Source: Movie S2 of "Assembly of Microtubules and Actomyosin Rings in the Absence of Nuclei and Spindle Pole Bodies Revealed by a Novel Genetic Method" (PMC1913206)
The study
The authors use the temperature-sensitive fission yeast mutant cdc16-116, in which the signal for cytokinesis stays on, as a way to obtain cell compartments without a nucleus or spindle pole bodies, and ask how the cytoskeleton behaves in them.

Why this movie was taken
To follow the actomyosin ring in live cells. Cells were held in S phase with 12 mM hydroxyurea for 6 h at 24°C, then moved to 36°C, still in hydroxyurea, to inactivate Cdc16p. They express Uch2p-GFP, which marks the nuclear envelope, and Rlc1p-GFP, a myosin regulatory light chain that marks the actomyosin ring. Both are GFP and appear in the same grey channel, so they must be told apart by shape and position. Single panel, confocal. The methods give 3D stacks with 0.6 µm steps every 2.5 min; it is not stated that each movie frame is one time point. No clock or scale bar is visible in the first and last frames.

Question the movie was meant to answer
How does the ring marker behave over time in the parts of the cell with and without a nucleus?

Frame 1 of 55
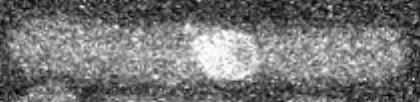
This is a single rod-shaped fission yeast cell, held in S phase by hydroxyurea: it has kept elongating without entering mitosis and carries one undivided nucleus near its middle. That nucleus is the large, bright rounded body outlined by Uch2p-GFP, probably looking filled because the envelope is seen through several optical planes.

Normally, Mid1p-dependent cortical nodes near the nucleus gather myosin II and actin into a medial ring during mitosis. The septation initiation network (SIN), signalling from the spindle pole bodies through the GTPase Spg1p, then supports ring maintenance, constriction and septum synthesis. Cdc16p, with Byr4p, forms the GAP that turns Spg1p off. Inactivating Cdc16p at 36°C should therefore keep the SIN on and drive septation even in this interphase cell. Because the nucleus has not divided, a septum would leave one compartment without a nucleus or spindle pole bodies, testing whether ring behaviour needs them locally.

At this point no septum or distinct Rlc1p ring is visible. The weak signal through the cytoplasm on both sides of the nucleus is probably unassembled Rlc1p plus background. A small bright spot at the cortex beside the nucleus could be early Rlc1p, but one noisy frame cannot establish that, and the nuclear signal could hide a faint ring.

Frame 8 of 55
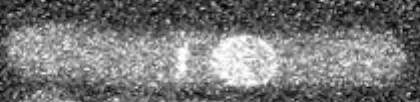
The cell has built an actomyosin ring in interphase and has begun to constrict it. Rlc1p first gathered in patches on opposite sides of the cortex beside the nucleus, then joined into a continuous band across the cell. The band has since shortened from both edges to roughly two-thirds of the cell width, as expected of a ring seen edge-on closing inward. The cortical spot in the first frame marked this site, so it was probably early Rlc1p.

The nucleus stays single and rounded, so nuclear division was not needed. Losing Cdc16p probably keeps Spg1p active, letting the SIN promote ring assembly and then septum synthesis, which in fission yeast normally accompanies constriction; the septum itself is unlabelled here.

The nucleus has also moved away from the ring, which held its position. Microtubule forces may be recentring it in the larger prospective compartment. The other side is set to become the anucleate one, but the ring is still open.

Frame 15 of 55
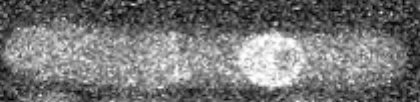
The cell has probably finished closing its actomyosin ring and is now taking it apart. Rlc1p first condensed from the shortened band into a compact spot about a third of the cell width, as expected of a nearly closed ring. From then on Rlc1p stretched again as a patchy line over three quarters or more of the width in the same plane, at first with the brighter spot still on it. By now the spot is gone and the line has dimmed to roughly half, but it still reaches nearly from cortex to cortex. Myosin is probably leaving the ring and spreading along the new division membranes before dispersing. A ring that broke up before closing could look similar, and the septum that would settle this is unlabelled. Bleaching alone is unlikely, because the nucleus has lost only about 5% of its signal.

The nucleus, still undivided, has kept moving away from the division site and now lies close to the middle of its own compartment, strengthening the recentring idea. If closure is complete, the opposite side is now an anucleate compartment. Neither compartment yet shows a new Rlc1p ring.

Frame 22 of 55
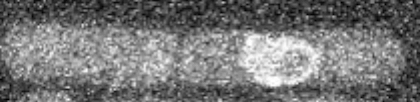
The cell has probably sealed its first division site, with the last of its Rlc1p now lining the new partition rather than forming a ring. A narrow dark gap has opened and deepened across most of the cell width at the old ring plane, as expected of a septum that excludes cytoplasmic GFP. Rlc1p flanks this gap as a faint line on each side, probably on the two new division membranes. The line on the anucleate side has faded first; the one on the nucleated side is still present. Myosin on both faces of a gap favours completed closure over ring collapse, although sealing is not shown directly. Neither side has yet assembled another ring.

The nucleus remains undivided and stays near the middle of its compartment, but it has stretched along the cell axis. Its envelope briefly drew out into a point toward the far cell end, then rounded again at that side. Microtubules attached at the envelope are probably pushing or pulling on it; the single, closed outline gives no sign of nuclear division. The dimmer area inside, on the side facing away from the division site, may be the nucleolus, with some Uch2p-GFP filling the rest of the nucleus.

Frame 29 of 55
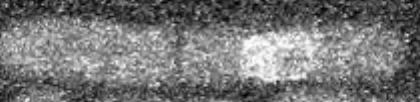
The cell has now cleared its first ring completely and is between rings: neither compartment has visibly begun another. The line of Rlc1p left along the nucleated face of the division site faded gradually through this interval and is now indistinguishable from cytoplasm, so this myosin is probably back in the diffuse pool. It outlasted the line on the anucleate face by several frames. The narrow, cytoplasm-poor gap at the old ring plane has stayed in place, deepened and spans most of the cell's width. That persistence favours a completed septum over ring collapse, although sealing is still not shown directly.

If the SIN is still active, the absence of a ring suggests that signalling alone does not immediately yield a visible new one. Slow release of myosin from the finished site could contribute. Faint cortical nodes would be lost in the noise, and the nuclear signal could hide some beside it.

The nucleus remains single and holds its position, but it is about a fifth longer than when it settled there, while its outline reversibly tapers and blunts, probably under microtubule forces. The dimmer region persists on its far side, consistent with a nucleolus.

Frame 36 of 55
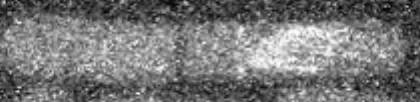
The nucleated compartment has assembled a second actomyosin ring and is probably just starting to constrict it. Rlc1p appeared first as a spot on one side of the cortex, soon after this interval began, at the edge of the nucleus facing the old division site. A matching spot on the opposite side joined it some three frames later, with a faint, broken line between them. Paired cortical spots in one plane are expected of a ring seen edge-on, and their persistence through several frames argues against noise. This repeats the patchy start of the first ring. The spots have now drawn slightly inward from the cortex, to just under nine tenths of the cell width.

The anucleate side shows no comparable Rlc1p, although its cytoplasmic signal persists. A cue from the nucleus, such as Mid1p exported to the nearby cortex, or SIN activity at the spindle pole bodies could explain the difference; this movie cannot separate them, and a later start there remains possible.

The near edge of the undivided nucleus has drawn slightly away from the new site, probably through microtubule forces. The old plane stays dark, consistent with a septum.

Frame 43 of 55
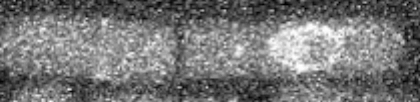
The nucleated compartment has constricted its second actomyosin ring almost to closure. The paired Rlc1p spots became a patchy band across the cell, which shortened steadily from both edges and is now one compact spot about a quarter of the cell width. This repeats the first ring's sequence, somewhat more slowly, so the compartment can run another cycle of ring assembly and constriction without nuclear division. The SIN, probably still on because Cdc16p is inactive, would explain this.

The undivided nucleus stretched, then drew back from the ring and rounded up, and it now lies near the middle of the space between this ring and the far cell end. It moved away during the first cycle too. Microtubule recentring would explain this; actin cables or ring closure, which displace nuclei in mitotically arrested fission yeast (PMC7814194), could contribute. If closure completes, a small anucleate compartment will lie between the two division planes.

The large anucleate side has begun gathering Rlc1p at one plane near its middle, with spots at opposite cortices. The signal is faint but has recurred at this plane for about six frames, so noise is unlikely. It is probably the start of a ring assembled without a local nucleus or spindle pole bodies, some seven frames later than on the nucleated side.

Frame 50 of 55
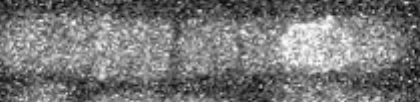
The large anucleate compartment has assembled a complete actomyosin ring and held it without visible constriction. Rlc1p now forms a thin band across the whole cell width, brightest at the two cortical ends, as expected of a ring seen edge-on. The end spots vary in brightness, with one now weak, but the band has not shortened. The second ring on the nucleated side began to constrict within about five frames of its first spot and was nearly closed after twelve; this one has stayed open for about as long since its first signs.

Ring assembly therefore does not seem to need a local nucleus or spindle pole bodies. Constriction may need them, probably because SIN signalling comes from the spindle pole bodies, although this ring could simply be slower.

The nucleated side's compact Rlc1p spot disappeared early in this interval, and a faint dark gap then opened in that plane, with a slight Rlc1p line along its nucleated face, as at the first site. This suggests closure, ring disassembly and a second septum, leaving a small anucleate compartment between the two division planes. The nucleus remains undivided and has settled at the middle of its shortened compartment, strengthening the recentring idea, with its outline still changing reversibly.

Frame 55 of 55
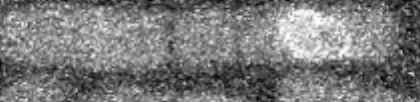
The anucleate compartment keeps its actomyosin ring open rather than constricting it. The Rlc1p band stays in the same plane, with spots at opposite cortices that flicker but do not move inward, and it still spans the full cell width. It is faint in the final frame, when the whole cell loses contrast against a rising background, so there is no good evidence of disassembly.

This ring has now stayed open for about seventeen frames since its first signs. The nucleated side took its second ring from first spot to disappearance in about fifteen. The contrast supports the idea that assembly can proceed without a local nucleus or spindle pole bodies while constriction probably cannot. Local SIN signalling from spindle pole bodies is the likely missing factor, but this is one cell and a much slower ring is not excluded.

The dark gap at the second division plane has deepened, strengthening the case for a second septum. The small compartment between the two planes shows no clear ring, nor does the nucleated side show a third. The nucleus stays single and at the middle of its compartment, its outline still changing, so both division cycles ran without nuclear division.

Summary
Fission yeast normally divides with an actomyosin ring positioned by the nucleus and driven to constrict by the SIN, which signals from spindle pole bodies. Inactivating Cdc16p should keep the SIN on, and S-phase-arrested cdc16-116 cells do septate (PMC2213707); this one divides repeatedly without nuclear division. Times assume one frame per 2.5 min, which is not confirmed.

Rlc1p formed a full ring beside the nucleus by frames 3–4 and constricted to a compact spot by frame 9 (20 min). It then spread as a line across the division plane, and from about frame 16 a dark gap, probably a septum, opened with Rlc1p on both faces. The anucleate face cleared by about frame 22, the nucleated face by about frame 28. The nucleated compartment began a second ring at frames 31–32 (about 75 min), started constricting it around frame 36 and lost its compact spot by frame 46 (112 min), leaving a second gap. The large anucleate compartment gathered Rlc1p from about frame 38 (92 min), had a full-width band by about frame 44, and kept it open to frame 55 (135 min). The nucleus stayed single.

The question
With a nucleus, Rlc1p goes through complete cycles: cortical spots, a band, shortening to a compact spot, then dispersal (frames 1–28 for the first ring, including the slow clearing along the septum, and 31–46 for the second). Without one, Rlc1p still builds a band from cortex to cortex, but it does not shorten over about 17 frames, longer than the second nucleated ring's whole course from first spot to disappearance. Ring assembly therefore seems independent of a local nucleus or spindle pole bodies, whereas constriction probably needs them. A second cell in Movie S1 from the same study behaves the same way. The limits are few, noisy cells, an unlabelled septum, a late start on the anucleate side, and an ending that cannot exclude very slow constriction.

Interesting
The anucleate ring forms near the middle of its compartment, about 58% of the way from the cell end to the septum, whereas the second nucleated ring forms at the nuclear edge, about a quarter of the way along its compartment. Cues from the cell ends, such as Pom1p inhibition (PMC9980708), or Mid1p left at the cortex, could place a ring without a nucleus. Confidence is low to moderate from one cell; measure ring positions in many anucleate compartments, with and without Pom1p or Mid1p.

The nucleus moves away from the ring during both cycles, starting before each ring closes, and finally settles at the middle of its shortened compartment. Microtubules, which centre the interphase nucleus (PMC8015250), may recentre it as the ring or growing septum blocks them on one side; actin cables and ring closure displace nuclei in mitotic arrest (PMC7814194) and are an alternative. The movement is clear, the cause a guess; image tubulin and repeat with microtubule- and actin-depolymerising drugs.

The nucleated compartment waits about 20 frames between closing its first ring and starting the second, although the SIN should stay on. Rlc1p lingers on the septum for most of that time, and the new ring starts only a few frames after it clears. Ring components may need recycling, or SIN output may fluctuate. Confidence in the order is moderate, from one cell, and faint nodes could be missed. Follow a SIN reporter such as Sid2p together with Rlc1p, using brighter imaging.

